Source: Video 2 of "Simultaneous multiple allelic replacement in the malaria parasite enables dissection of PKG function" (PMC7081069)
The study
The authors engineer Plasmodium falciparum blood stages so that rapamycin-induced Cre recombines one of two lox pairs in the gene for the cGMP-dependent protein kinase PKG, giving two differently altered, differently coloured parasite populations in one culture.

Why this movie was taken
It compares both populations with controls, all line pkg:ckoR_mutGFP, in one field. Red (mCherry): PKG gene disrupted. Green (eGFP): PKG replaced by a GFP fusion with seven phosphorylation sites changed to alanine. Mock (DMSO)-treated schizonts carry neither reporter and appear grey. Mature schizonts in human red blood cells were synchronised with a reversible PKG inhibitor (compound 2), washed, mixed in equal proportions (mock to rapamycin-treated) and filmed for 30 min. Single panel, DIC with fluorescence overlaid; DIC every 10 s, fluorescence every 2 min. No clock is printed. The bar is unlabelled; the legend for the related stills gives 10 µm, not confirmed for this movie.

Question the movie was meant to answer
After inhibitor removal, what happens to the grey, red and green schizonts, and does their behaviour differ?

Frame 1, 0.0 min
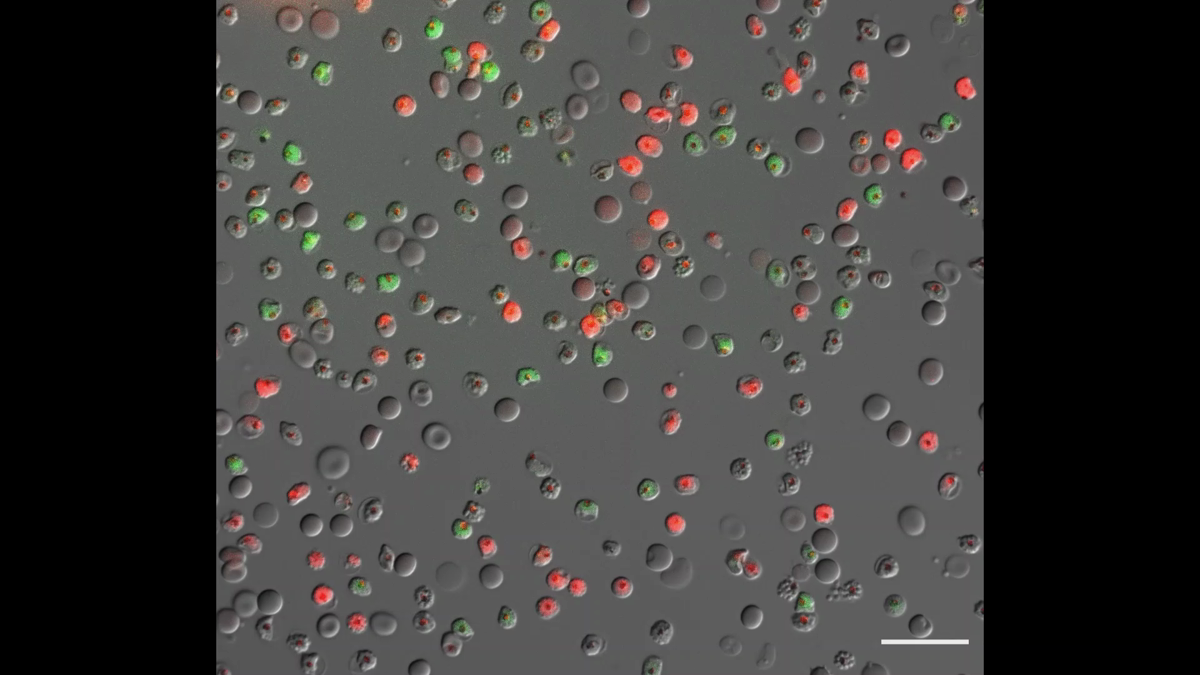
Each infected red cell here carries a mature Plasmodium falciparum schizont: many daughter merozoites packed inside a parasitophorous vacuole, around the haemozoin left from haemoglobin digestion. From other work, rising cGMP activates PKG, which drives calcium release and discharge of the protease SUB1 [PMC3649973]. The vacuole membrane then ruptures, followed shortly by the red cell membrane [PMC5500368], and merozoites disperse to invade new cells. Compound 2 held PKG inactive so parasites matured together; washing it out should release that block.

The experiment asks whether this step needs PKG, and whether it needs the seven phosphorylation sites. Reporter-negative schizonts keep unmodified PKG, mCherry schizonts have lost it, and eGFP schizonts depend on the alanine-substituted fusion.

All three populations are present and mostly still enclosed, many with a red cell rim around a granular parasite, among smooth, apparently uninfected red cells. Several schizonts, mainly reporter-negative but including some with mCherry, look like lobed merozoite clusters; a still cannot tell whether these are tightly segmented or have already lost a membrane. One or two reporter-negative clusters, including one beside an eGFP schizont low in the field, already have a few loose merozoites next to them. The small central spot in reporter-negative cells coincides with the pigment and is probably haemozoin signal, so only signal across the whole parasite should be read as mCherry. No widespread merozoite dispersal is evident yet.

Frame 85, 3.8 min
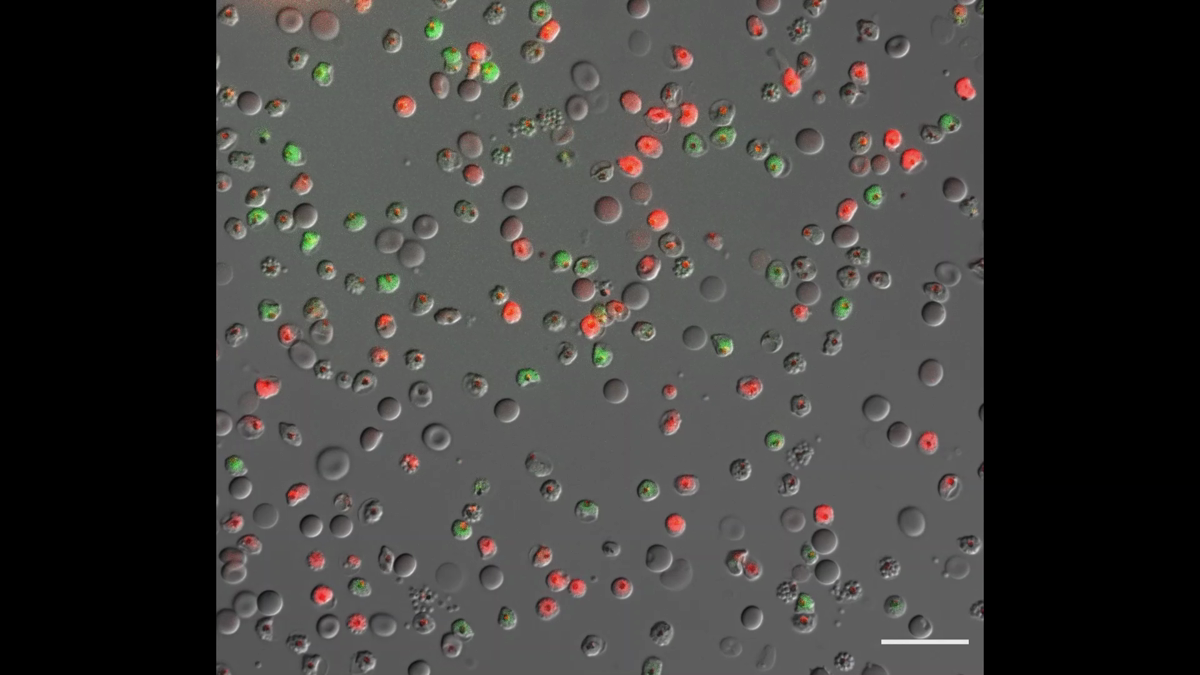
Egress has begun, and it is clearest in reporter-negative schizonts, as expected if washout lets unmodified PKG signal again. One of these, low in the field among mCherry cells, goes from a lobed, compact schizont to a spray of separate merozoites within about half a minute, just before 2 min. Others open into rosettes and shed a few merozoites nearby. Such abruptness fits the final red cell membrane rupture, the culmination of a slower protease cascade.

An earlier step is also visible. Toward the lower right a rimmed reporter-negative schizont keeps its rim until 2.9 min and is a cluster of distinct merozoites by 3.2 min. In other work, sudden loss of DIC contrast with clearer merozoites marks vacuole rupture [PMC5500368], so this is probably that event, with release still to come.

Two neighbours in the upper part of the field also open. One spreads its merozoites between about 2.3 and 3.2 min; the other starts to shed some but keeps a compact core. Both carry a faint eGFP-like tint, but the background there is hazy and the fluorescence overlay does not visibly change during these minutes, so their genotype is uncertain.

No mCherry schizont visibly disperses, and clearly eGFP-positive ones remain enclosed. Several lobed mCherry clusters stay unchanged, so a lobed outline alone does not mean active egress. It is too early to separate block from delay.

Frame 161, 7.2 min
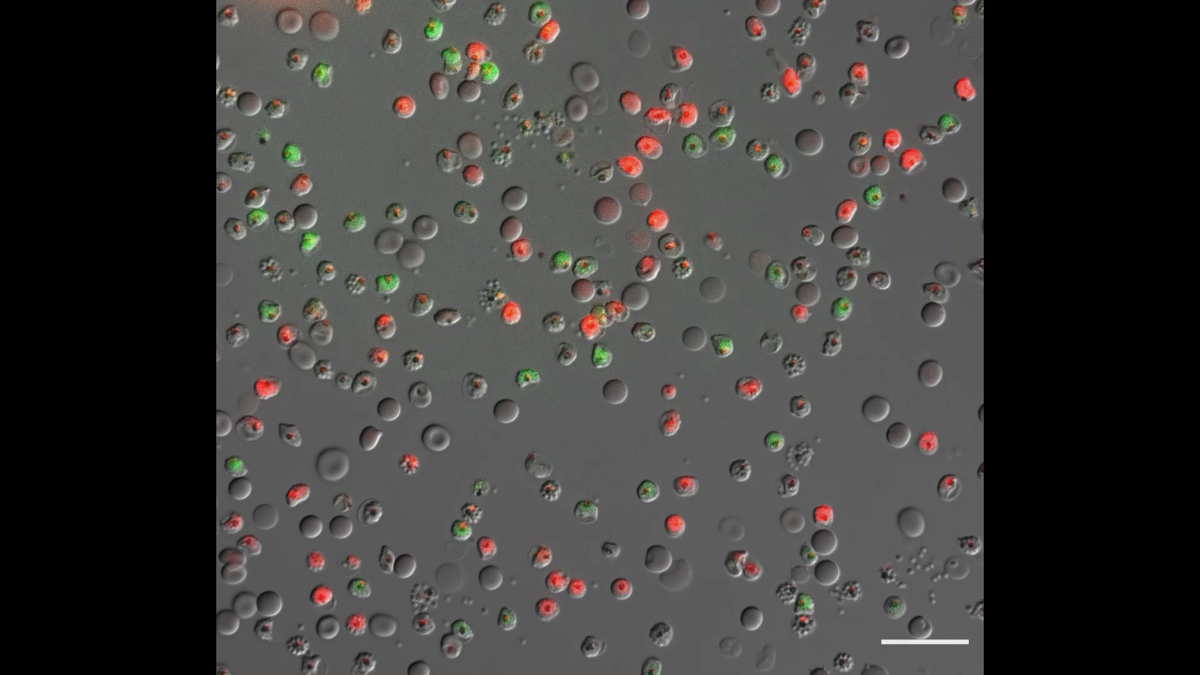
Reporter-negative schizonts keep completing egress, each on its own schedule, while the other two populations hold. The schizont toward the lower right that lost its rim at about 3 min stays a tight cluster until 4.9 min, opens by 5.2 min and has scattered its merozoites by 5.9 min, leaving the pigment behind. It therefore spends about two minutes between probable vacuole rupture and red cell rupture, a pause in which proteolysis of the red cell skeleton could be finishing. The released merozoites then spread slowly, and one comes to lie against a pale red cell, but invasion is not resolved.

A second, beside an mCherry schizont, opens more gradually from about 6 min and is an open brood by 7.2 min. The reporter-negative schizont touching an eGFP schizont low in the field loses its smooth outline at about 6.5 min and begins to loosen. A few other schizonts without clear reporter signal, including one near the top at about 3.9 min, change from a rimmed cell to a lobed cluster between consecutive images and then stay tight. This is probably vacuole rupture with the red cell membrane closing around the merozoites, so lobing can precede release.

No mCherry or clearly eGFP-positive schizont disperses or makes this rim-to-cluster change. For mCherry parasites this fits a need for PKG; eGFP parasites may only be slower.

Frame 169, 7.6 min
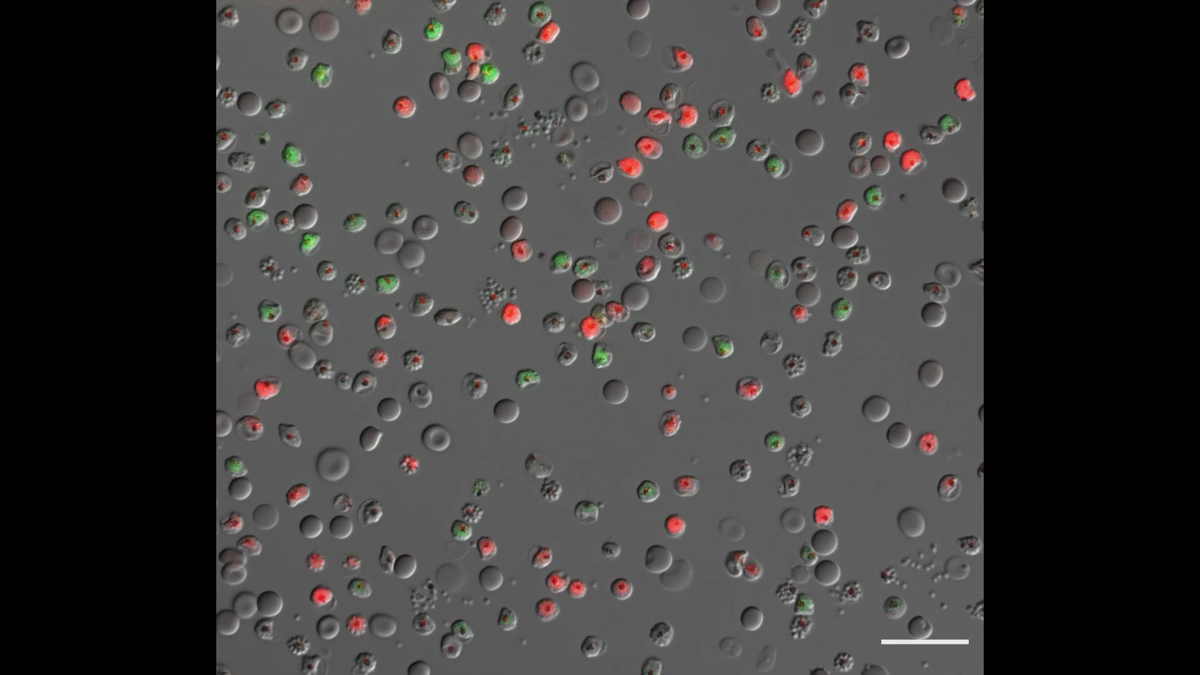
No brood bursts apart in this interval, but the culture is not quite still: a reporter-negative schizont low in the field, beside a collapsed-looking cell, changes from a smooth-edged parasite to a rosette with distinct merozoites. This is probably its vacuole rupturing. The reporter-negative schizont touching an eGFP schizont, which began to loosen at about 6.5 min, opens further, and the cluster beside an mCherry schizont spreads into individual merozoites around its pigment while its mCherry neighbour stays compact. The brood released earlier toward the lower right remains scattered. The slow spreading probably reflects drift and relaxation of merozoite contacts after the membranes have failed, unlike the abrupt ruptures seen earlier.

The fluorescence refresh near 7.6 min, the first visible one, clears the upper-field haze, so the dimmer tint there does not mean parasites have lost eGFP. The merozoites from the ruptured pair in that area now show little beyond pigment signal, which makes my earlier eGFP-like tint more likely background and the pair probably reporter-negative, though their genotype is still not proven.

mCherry schizonts and clearly eGFP-positive schizonts remain enclosed or clustered. That extends the difference, but less than half a minute cannot separate delay from block in eGFP parasites.

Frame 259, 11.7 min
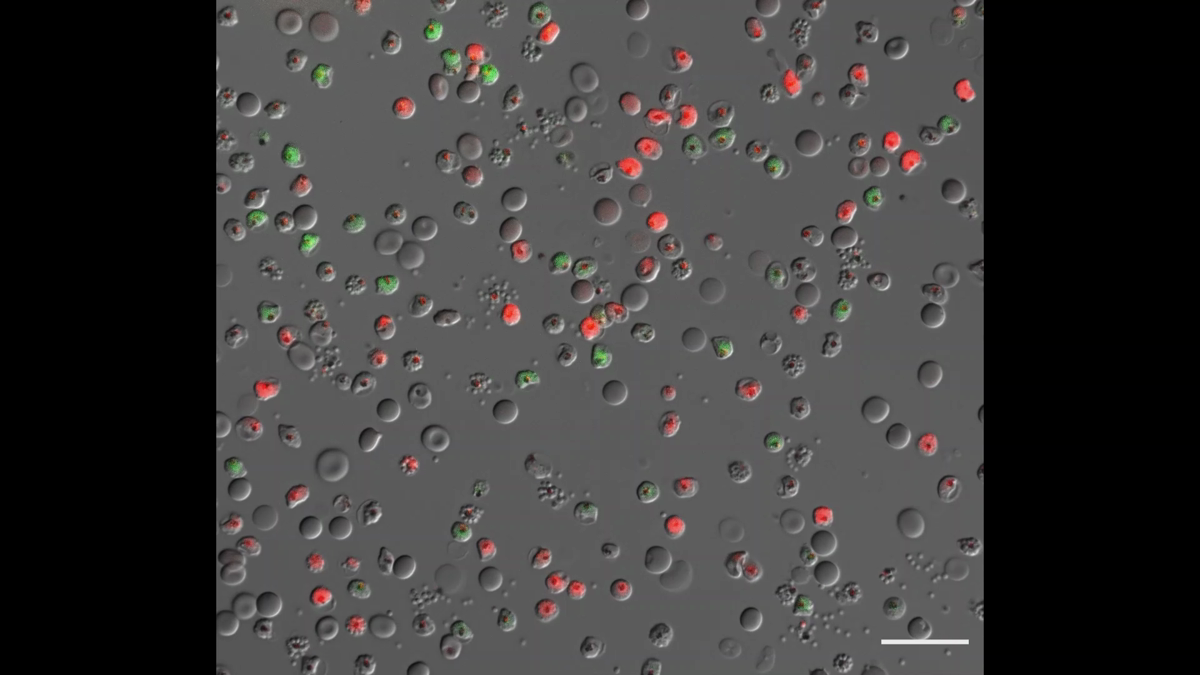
Reporter-negative schizonts are now egressing in a run, still each on its own schedule. The one touching an eGFP schizont low in the field scatters at 8.0 min, leaving pigment behind. Another near the left side stays compact until 10.3 min and is open by 10.7 min. Right of centre, two neighbouring schizonts follow each other: one loses its outline by 10.3 min and is open by 10.8 min, the other loses its rim at about 9.8 min and is open by about 11 min, so their broods merge. At the top edge, a schizont that became a rosette at about 10.3 min opens at 11.7 min. The repeated pattern of rim loss, pause and burst supports vacuole rupture followed, after proteolysis, by sudden red cell membrane failure.

Two others release more gradually. One loses its rim and becomes a rosette between 7.6 and 8.0 min, then loosens only slightly, with a few free merozoites nearby by 11 min. The other spreads beside a collapsed-looking cell from 8.0 min. Their merozoites probably still adhere to each other or remain caught in partly ruptured membranes. Other reporter-negative schizonts only reach the rosette stage.

mCherry schizonts, including the lobed ones, still do not disperse. Clearly eGFP-positive schizonts also hold, even right beside bursting neighbours. Uneven inhibitor washout is therefore an unlikely explanation, though delay in the eGFP parasites remains possible.

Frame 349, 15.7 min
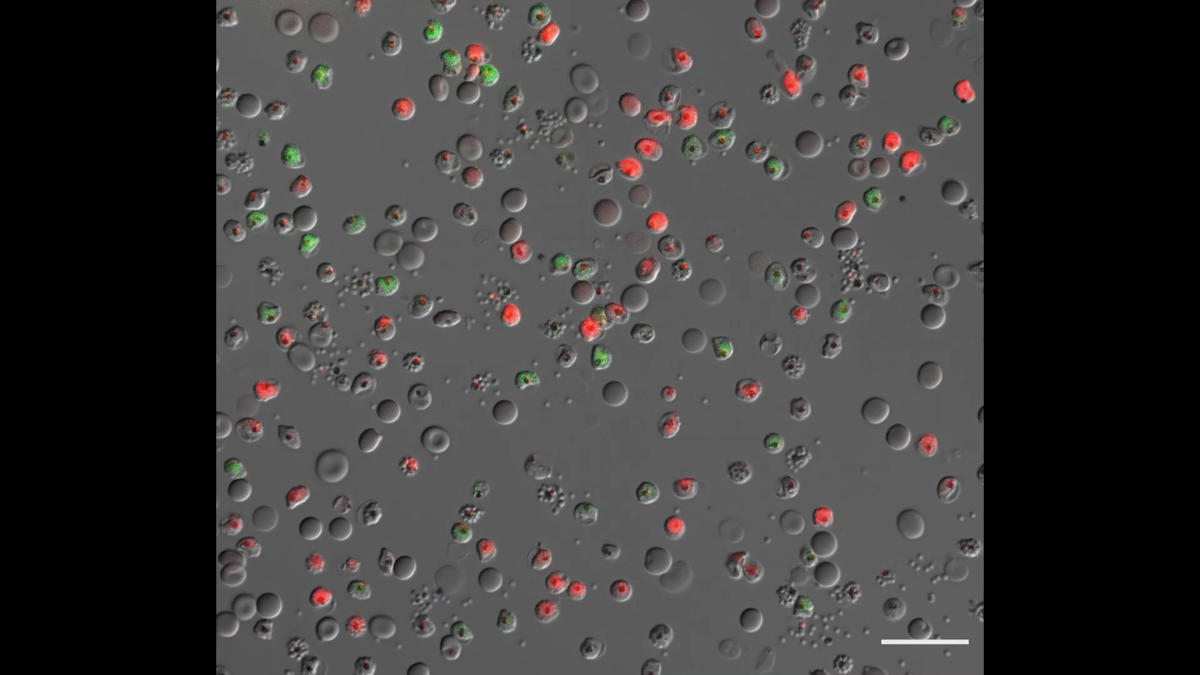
Reporter-negative schizonts are still completing egress, although I can clearly date only two new bursts. One keeps its red cell rim until 12.3 min and has opened into a loose brood by 13.0 min, with no long lobed stage in between. The other, already a lobed cluster beside an eGFP schizont, stays tight until 13.0 min and scatters by 13.7 min. The interval between vacuole rupture and red cell rupture therefore probably varies between cells, and the collapsed, lobed stage can be very short. Both leave pigment behind among their merozoites.

Broods released earlier keep loosening, including one near the left side, whose merozoites spread away from the pigment, and a pair of clusters toward the right.

The neighbours of these bursts do not follow. The mCherry schizont near the first burst and the eGFP schizont touching the second stay unchanged, as do lobed mCherry clusters elsewhere. Nearly 16 min in, a brief delay in the phosphosite mutant becomes less likely, but a longer delay is still possible.

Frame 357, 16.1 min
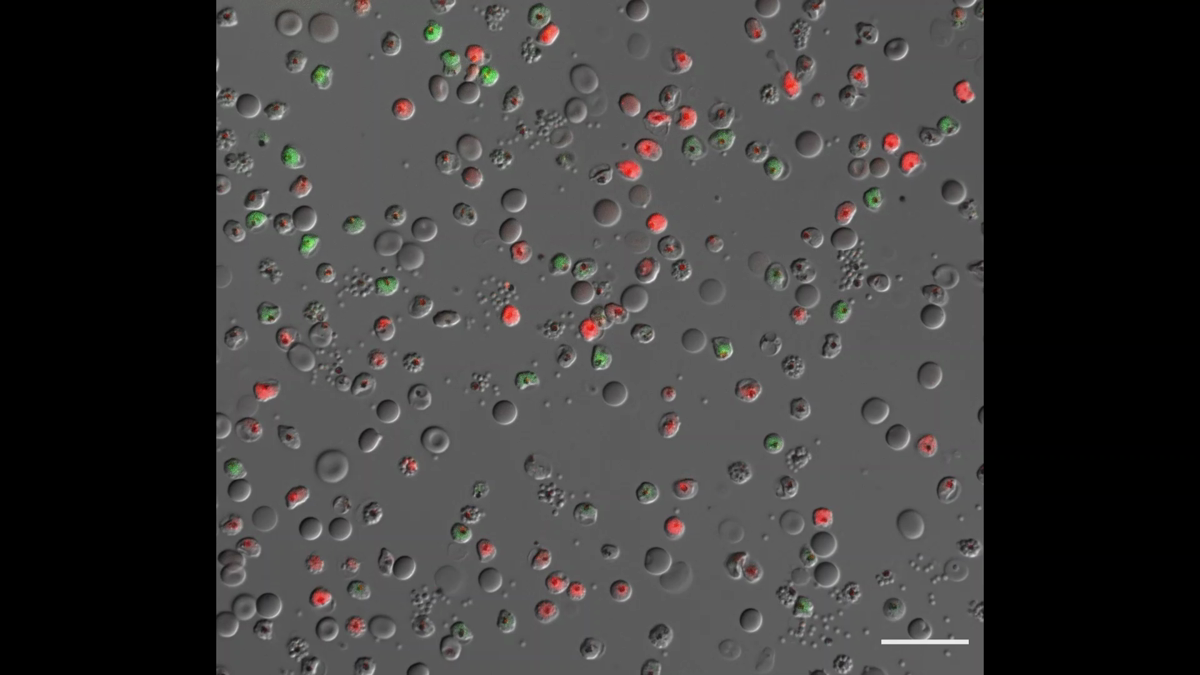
No schizont clearly begins egress in this interval of under half a minute, so the system is between bursts. That fits a population in which each parasite reaches red cell membrane failure on its own schedule. Reporter-negative broods that are already free, such as the elongated one right of centre, stay loosely grouped around their pigment with only small shifts, as expected of merozoites drifting after the membranes have gone. A nearby reporter-negative rosette remains tight, so lobed parasites can pause for a while before release, or may fail to release at all.

mCherry schizonts and clearly eGFP-positive schizonts also keep their outlines, including those near the freed merozoites. The slightly weaker eGFP in several intact cells coincides with a fluorescence refresh, so it need not mean the fusion protein is being lost or leaking out. This short quiet interval neither strengthens nor weakens the case for a block over a long delay in the phosphosite mutant.

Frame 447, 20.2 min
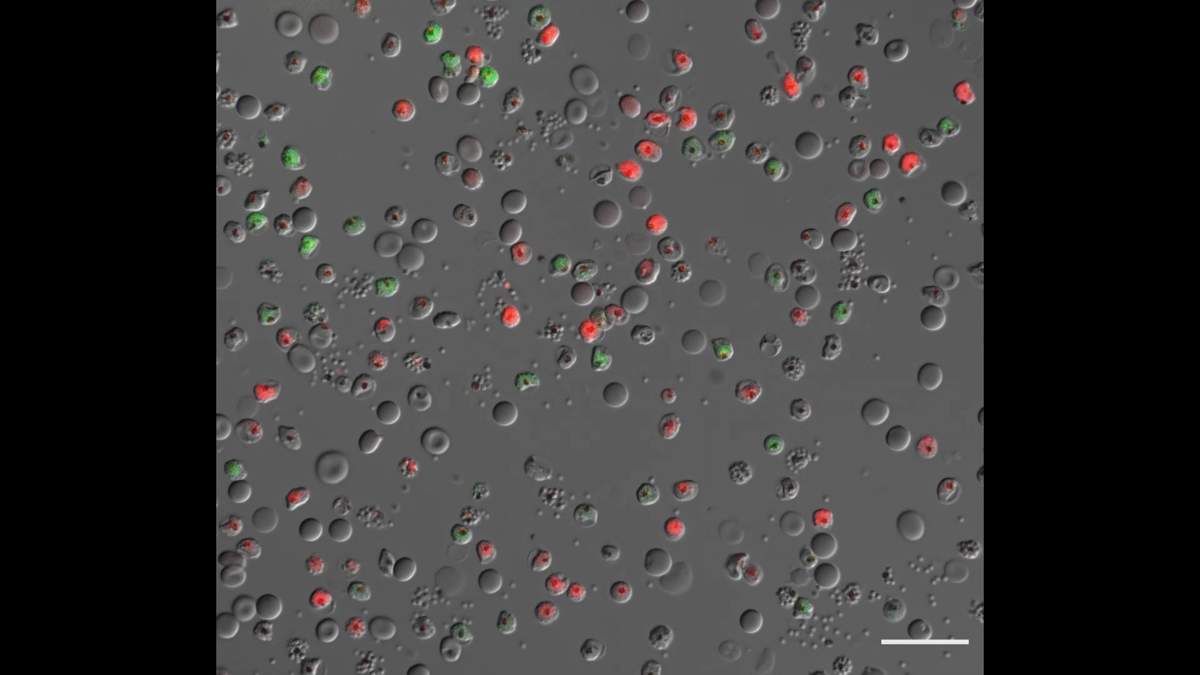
Reporter-negative schizonts are still reaching red cell membrane failure late after washout, and several show both egress steps within this interval. In the lower left one keeps its red cell rim until about 16.3 min, is a lobed cluster by 16.7 min, holds until 19.0 min and has opened by 19.2 min, scattering soon after. Nearly three minutes therefore separate its probable vacuole rupture from release. Near the lower edge another loses its rim at about 18.3 min and loosens into a brood by 20 min. Left of centre, a rosette that was already tight, close to a lobed mCherry parasite, loosens from about 18.6 min, and by 20 min its pigment lies beside the merozoites. The spread in timing probably reflects parasites differing in maturity, or in how fast their protease cascade runs.

One small, smooth cell above centre with some mCherry-channel signal abruptly loses DIC contrast between 16.6 and 16.9 min, leaving its pigment in a faint granular outline rather than a spray of merozoites. This looks more like lysis, or arrest after rupture, than productive release. Its signal could be pigment and background in a reporter-negative parasite or weak mCherry, so I would not count it as PKG-null egress.

Clearly mCherry-positive parasites, including lobed ones, and clearly eGFP-positive schizonts still do not disperse. At 20 min, any delay in the phosphosite mutant must be long, though a permanent block is not proven.

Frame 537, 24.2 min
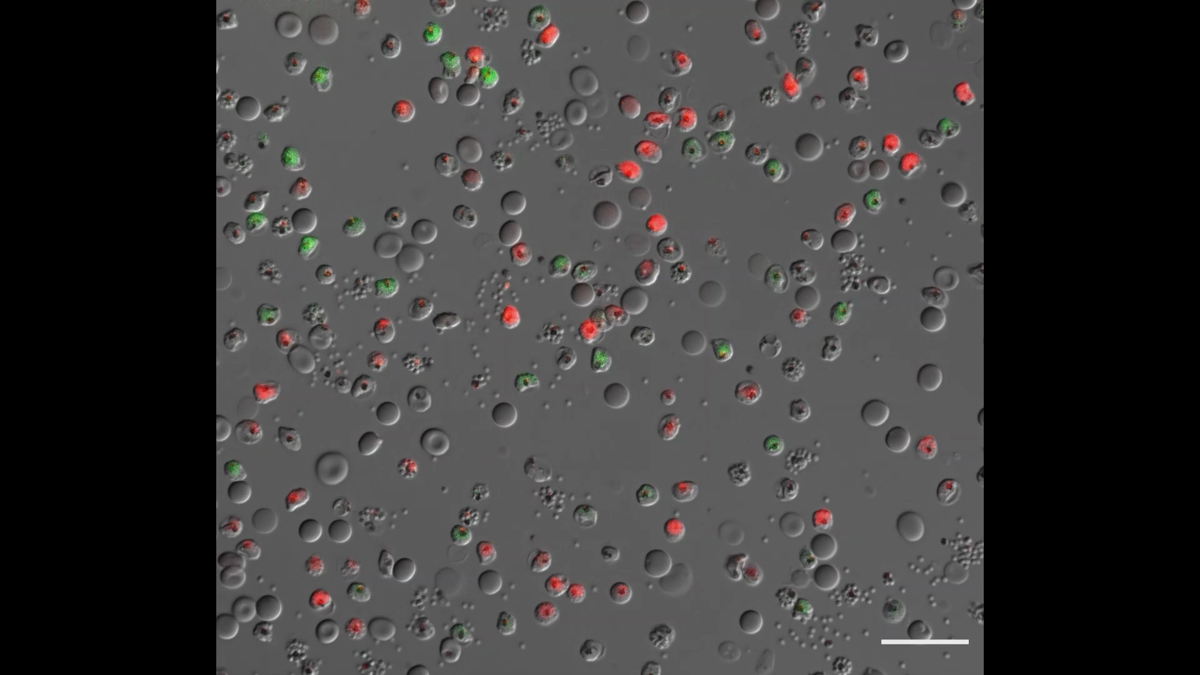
A reporter-negative schizont near the right edge completes egress more than 22 min after washout, so the egress pathway is still finishing in late parasites. It is an irregular lobed parasite until about 21.3 min, rounds into a regular rosette by 21.6 min, holds until 22.6 min, and has scattered into a brood by 22.9 min, leaving its pigment at one side. Rounding and then sudden release about a minute later probably mark vacuole rupture and red cell membrane failure. Its merozoites spread little further by 24 min.

Two other reporter-negative schizonts start the sequence. Between two eGFP schizonts near the left side, one loses its smooth outline at about 23.5 min and becomes a lobed cluster. Low in the field, below a group of mCherry parasites, another large schizont shows clearer merozoites from about 23.5 min but stays together.

Elsewhere, change is mostly rearrangement of free merozoites. Two reporter-negative rosettes in the lower right stay tight, and some rimmed reporter-negative schizonts remain, so unmodified PKG does not guarantee release by now. Still, no clearly mCherry- or eGFP-positive schizont disperses. This continues to favour a block, or a very long delay, in both altered populations.

